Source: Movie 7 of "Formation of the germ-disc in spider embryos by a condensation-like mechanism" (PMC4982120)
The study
The author films living spider embryos, labels cell outlines and injects inhibitors to study how the germ-disc, the region that gives rise to the embryo proper, is set up on the yolky egg. Cells outside it are called extra-embryonic.

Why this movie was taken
It is part of the analysis of cell division during the initial phase of germ-disc formation. One embryo fills the view, with neighbours at the edges; no injection or treatment is mentioned. It is bright-field time-lapse at room temperature. Cell outlines are not visible; the pale spots are nuclei with their surrounding cytoplasm. Coloured dots are added tracking marks, not fluorescence: four cells are marked at the 64-cell stage and descendants keep their colour. Yellow and blue (cyan) mark two cells assigned to the future germ-disc, orange and magenta two assigned to the extra-embryonic region. The printed clock runs from 0 to 8 h; frame interval and scale are not stated.

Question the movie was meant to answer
How do the divisions and positions of the tracked cells and their descendants compare between the two regions?

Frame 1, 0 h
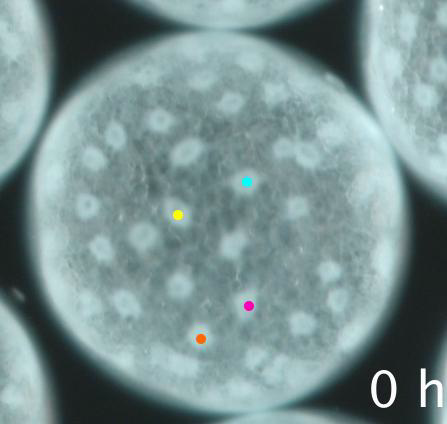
A spider egg at the 64-cell stage is mostly yolk, with its nuclei now near the surface, each in an island of yolk-poor cytoplasm that looks pale against the granular yolk. Earlier work on this spider shows that cleavage nuclei rise from the egg's interior and that membranes partition the egg by about the 16-cell stage, so each island probably belongs to a large, yolk-filled cell whose borders are invisible here. Later, one side of the egg carries the germ-disc, a dense sheet of small cells that builds the embryo, while extra-embryonic cells cover the rest.

That asymmetry could arise if future disc cells divide more, if cells move toward the disc, or both. Following four founders and their descendants lets division counts be compared with changes in position.

At present the blastoderm shows no obvious disc: the islands are widely scattered, without a distinct dense cluster, and the two future disc founders (yellow, cyan) look much like the two extra-embryonic ones (orange, magenta). Several islands have a darker centre, probably the nucleus, suggesting interphase. A few are elongated or closely paired, possibly cells entering or leaving mitosis, though one frame cannot separate that from chance neighbours.

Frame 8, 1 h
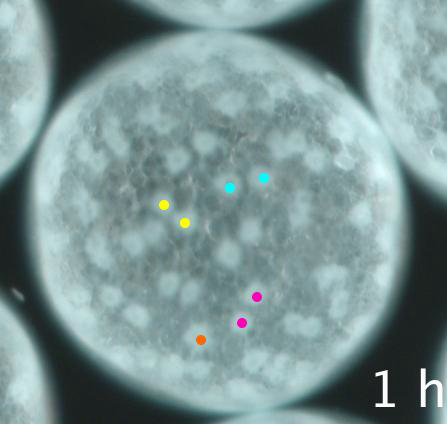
The blastoderm passes through a nearly synchronous round of division, shared by cells of both future regions. Islands lengthen and split in two across the visible surface, as expected when an elongating anaphase spindle carries the daughter nuclei, each with its share of cytoplasm, to opposite ends of the cell. The cyan founder separates first, with yellow and magenta following shortly after; orange is still single. The marked divisions so far therefore reveal no head start for the disc side as a whole, since extra-embryonic magenta keeps pace with yellow.

The elongated island near the yellow founder and the one at the centre of the view both split, so their earlier shape probably did reflect preparation for division. Many dark centres fade beforehand, consistent with nuclear envelope breakdown.

Sisters separate along differently oriented axes but stay close together. This local separation can be explained by division itself, and neither marked group yet shows a collective shift toward a disc.

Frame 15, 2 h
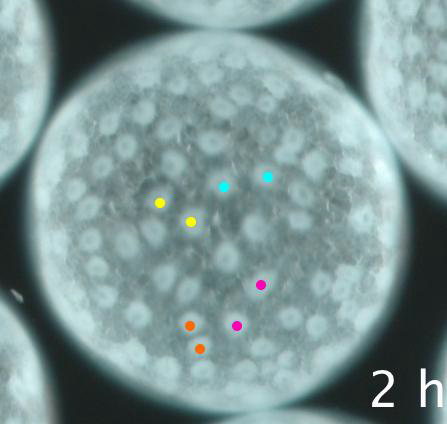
The blastoderm completes its division round and settles into interphase. Orange, the last marked founder, splits early in the interval, so each of the four founders now has two descendants. Its lag was short, and both regions have undergone the same number of divisions. If the whole egg kept pace, it now holds about 128 cells.

Sister islands move apart mostly in the first part of the hour, then nearly stop. This fits late spindle elongation followed by each nucleus taking up a position within its new cell, probably guided by microtubule asters, rather than sustained migration. The orange sisters look closest, though they divided last and the egg's curvature foreshortens their spacing.

The islands round up, and many regain a darker centre ringed by pale cytoplasm, as expected when nuclear envelopes re-form and nuclei swell. The islands are more numerous and fairly evenly spaced, with neither a dense disc nor a shared drift of the marked cells. So far, neither division number nor directed movement distinguishes the two regions.

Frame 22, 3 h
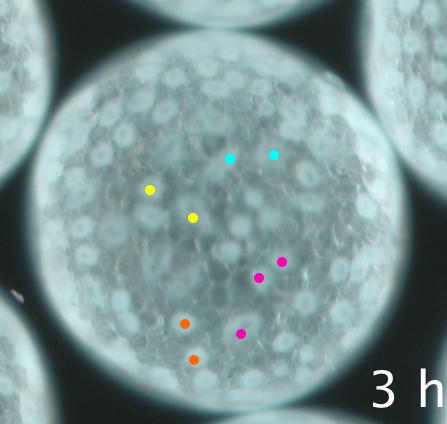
The blastoderm enters its next division round, now visibly staggered. After a quiet interphase, two unmarked islands at the centre of the view enlarge and lose their sharp edges and dark centres, then each splits in two. The magenta descendant nearer them follows, while its sister is swollen and diffuse, probably in mitosis. Other islands around the centre have also blurred, whereas many farther out keep interphase-like dark centres. Mitosis thus appears to spread outward, perhaps because neighbouring cells inherited similar cycle timing; a signal passing between cells is also possible.

The blurring fits nuclear envelope breakdown and mixing of nuclear and cytoplasmic contents, although islands sinking slightly into yolk could add to it.

The marked counts are now three magenta and two each of yellow, cyan and orange, so an extra-embryonic lineage leads, at least briefly. The cyan pair shifts together away from the centre while the orange sisters spread apart. These modest movements could reflect local rearrangement around dividing cells; no dense disc has formed.

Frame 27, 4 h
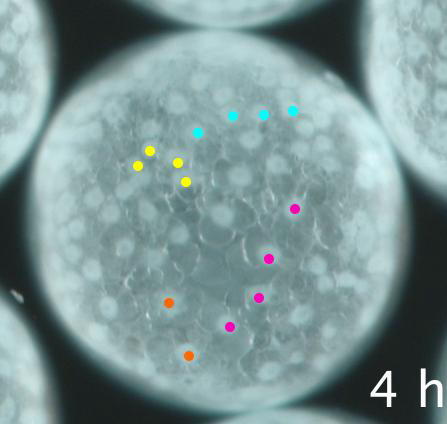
Division and movement now begin to reshape the blastoderm together. Both cyan cells and the remaining undivided magenta cell split early, then the more central yellow cell, with its sister following only at the end. The count is four each for cyan, yellow and magenta, but orange still has two, so magenta's lead was brief and the lag belongs to one extra-embryonic lineage, not the whole region. Orange may have a longer cycle or simply a delayed division.

Two movements overlap. The surface turns, carrying cyan, yellow and central islands away from the orange side. Turning explains only about half of the displacement, though, because the outer orange cell hardly moves. The groups also spread apart around the centre: allowing for egg curvature, yellow to orange widens from about 46 to 53 degrees of arc and cyan to magenta from about 42 to 50. Magenta sisters keep separating well after division, whereas yellow sisters stay close.

Between these groups the surface becomes sparsely occupied, exposing curved outlines that are probably large yolk granules. Other work places the first uneven cell density about 4 h after the 64-cell stage (PMC9535882), so this gap may be the first asymmetry. Cells may be pulled apart by cytoskeletal forces, but no compact disc is visible.

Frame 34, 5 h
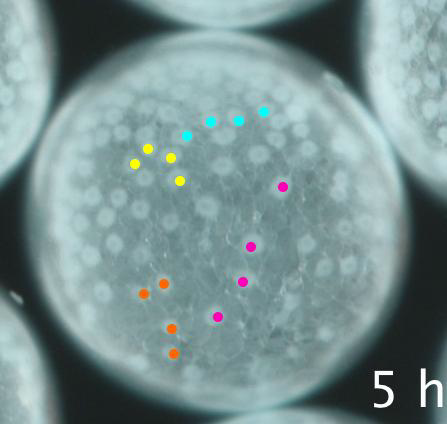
The blastoderm completes the delayed orange divisions and returns to interphase. Both orange sisters split within the same 10 minutes, midway through the interval, giving each founder four descendants. Orange was therefore about 40 to 90 minutes behind the other lineages but did not skip a round; equal counts mean extra division has not set the two regions apart.

Position now differs more than number. The cyan row shortens by about a fifth, and its nearest cell closes on the yellow group, while magenta stays strung out and slightly lengthens. Local gathering of disc-side cells, perhaps by cortical actomyosin or adhesion, would explain this better than division.

The shared shift is mostly whole-surface turning in this interval: all groups, magenta included, first turn together by about 7 degrees, then turn back by about 5, keeping much of their arrangement. It is therefore not evidence of migration toward a disc. A dark rim opens beyond the cyan side, so the egg has probably contracted from its envelope, leaving fluid-filled space. Curved yolk outlines also fade, and many islands regain darker centres, probably re-formed nuclei.

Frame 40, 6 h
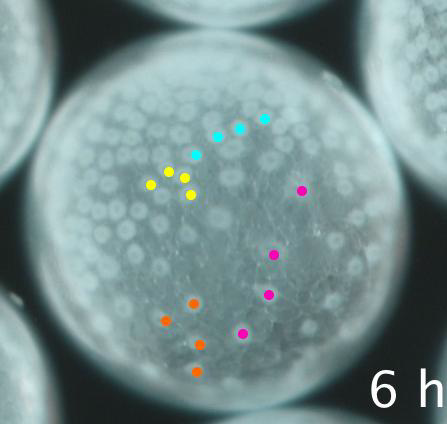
The blastoderm stays in interphase while the egg turns and the spacing of its cells changes slightly. No marked cell divides, so every founder still has four descendants, and many unmarked islands keep crisp, dark, probably nuclear centres.

Most of the movement is shared: all groups turn together by about 10 degrees, as if the egg or its whole surface were rotating, so the drift does not show migration toward a disc. Smaller changes remain. The yellow cells draw together by about a fifth, whereas the magenta chain lengthens by less than a tenth and the upper orange sisters separate. Yellow and cyan, however, keep nearly the same distance from each other once curvature is allowed for. Turning should make yellow look wider as it faces the viewer and orange narrower as it nears the rim; both do the opposite, so their spacing changes are probably real.

Beyond yellow and cyan lies a crowded field of small islands, plausibly the early disc, with sparse extra-embryonic cells opposite. Some of this crowding may simply have turned into view. Adhesion or cortical tension could gather the disc cells, but neither is visible here.

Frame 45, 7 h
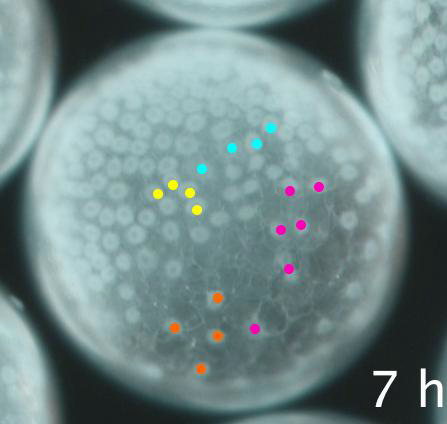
A new division round begins between the two marked regions and in the extra-embryonic magenta lineage, while the marked disc cells stay in interphase. Unmarked islands between yellow, cyan and magenta lose their sharp edges, then split. The two magenta cells nearest cyan, which are sisters, divide together mid-interval, giving six magenta against four each of yellow, cyan and orange. A third magenta island now has pale lobes on both sides, so it may be dividing. As in the last round, central cells precede orange, so timing may be shared locally; the matched sisters suggest that it may also be inherited. Marked disc cells have not divided more, so extra division is unlikely to explain their clustering.

Late in the interval, the upper magenta cells draw together and approach cyan and yellow, leaving the lowest behind; my reading of magenta as steadily lengthening therefore needs qualifying. The upper orange sisters move farther apart while yellow and cyan keep their spacing. Whole-surface turning continues at first but explains little of this late movement, so cells probably rearrange too, perhaps under cortical tension. Thin curved strands in the sparse region are probably cytoplasm between yolk granules.

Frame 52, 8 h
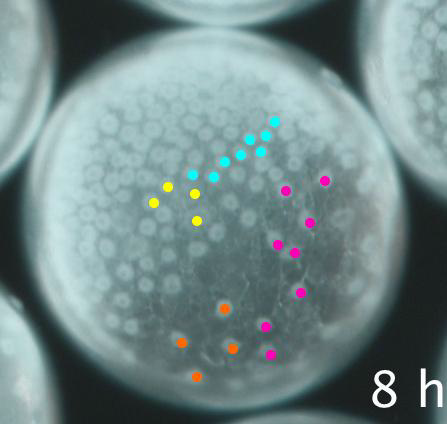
The blastoderm extends its division round into the disc side, with timing following sister pairs more closely than region. The magenta island with two pale lobes splits first, confirming it was dividing. The two cyan sisters nearest yellow follow together, then the lowest magenta cell, and finally the other cyan sisters, about 40 minutes after the first pair. Matched sisters suggest that cycle timing is partly inherited, although sisters also share a neighbourhood. Cyan and magenta now have eight cells each, while yellow and orange still have four, so each region totals twelve marked cells. That balance strengthens the case against extra division as the cause of disc crowding.

The new cyan cells stay in a tight band that lengthens by about a quarter, partly through division, and its nearest cell lies closer to yellow, whereas magenta stretches again over sparsely occupied yolk. One new magenta cell separates from its sister and settles beside a non-sister, so local rearrangement follows division. Yellow loosens somewhat, so disc-side gathering is not uniform. Cortical tension or adhesion could hold the crowded side together, but neither is visible. The contrast resembles an emerging disc, without a sharp border yet, and continued surface turning may contribute.

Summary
The spider egg divides its nuclei, each in a pale cytoplasmic island, across a yolky surface while cells on one side become crowded and those on the other stay sparse. At 0 h the islands are scattered without an obvious disc. All four founders divide between about 50 and 90 minutes. The second round is staggered: magenta leads at about 3.5 h, cyan and yellow follow by about 4.3 h, and orange divides only at 5 h. During it the groups spread apart and the surface between them empties. Between just after 5 h and almost 7 h no marked cell divides, yet yellow tightens while magenta lengthens and the upper orange sisters separate, so spacing changes without division, although most movement then is the whole surface turning. By about 6.5 h small islands crowd the disc side. The third round starts at about 7 h in magenta, then reaches cyan, but not yellow or orange by the end, about 8.5 h. Crowded and sparse regions then contrast strongly, without a sharp border. Cell rearrangement probably contributes; its forces are not visible here.

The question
The movie answers this partly. Division counts do not separate the regions: every founder has two descendants at 2 h and four at 6 h, and at the end cyan and magenta have eight while yellow and orange have four, or twelve per region. Timing varies by lineage. Positions differ more: the cyan row shortens and approaches yellow between 4 and 5 h and stays a tight band beside it, whereas magenta and orange occupy a wider, sparse area, although yellow loosens late. This favours rearrangement over extra division as the source of crowding. Companion recordings from the same study fit this: two tracked nuclei halve their separation over 5 h without dividing, forming disc cells are reported to expel yolk, and an actin inhibitor, but not a microtubule inhibitor, is reported to block disc formation. Cells may therefore condense by shedding yolk and shrinking, which this movie cannot show. Founder number also matters, because only a small portion of blastoderm cells becomes extra-embryonic (PMC9574639), so equal marked totals do not mean equal regions. Only four lineages in one embryo are followed, the third round is unfinished, turning and curvature distort distances, and the densest disc-side cells are unmarked.

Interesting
1. Cycles lengthen and drift apart, but sisters stay matched. Cyan takes just under 3 h between its first two divisions, then 4 to 4.7 h; magenta slows similarly. Orange lags in the second round, while most sisters divide within 10 minutes and all those seen dividing within about 30. Yellow and orange have not yet clearly outlasted cycles seen in this movie, so their missing third division is not proof of a lag. Inherited regulators or local nuclear-to-cytoplasmic ratio could set timing; the timing is clear, the cause a guess. Nuclear and membrane labels in many embryos, with cell volumes, would test it.

2. The surface moves as a whole. Marked groups turn away from the orange side until about 5 h, turn partly back, then turn by about 10 degrees more over the next hour, while yolk outlines appear and fade and a gap opens under the envelope. Surface flow, yolk contraction or egg rotation could do this. I am fairly confident of the movement, not its cause. Tracking yolk and membranes in three dimensions, then inhibiting actomyosin, would separate these.

3. Cells within clones mix differently. Cyan stays in one tight band, whereas a magenta cell leaves its sister and settles beside a non-sister of its own clone. Adhesion might differ between regions; confidence is low from so few clones. Clonal membrane labelling and cadherin knockdown could test it.

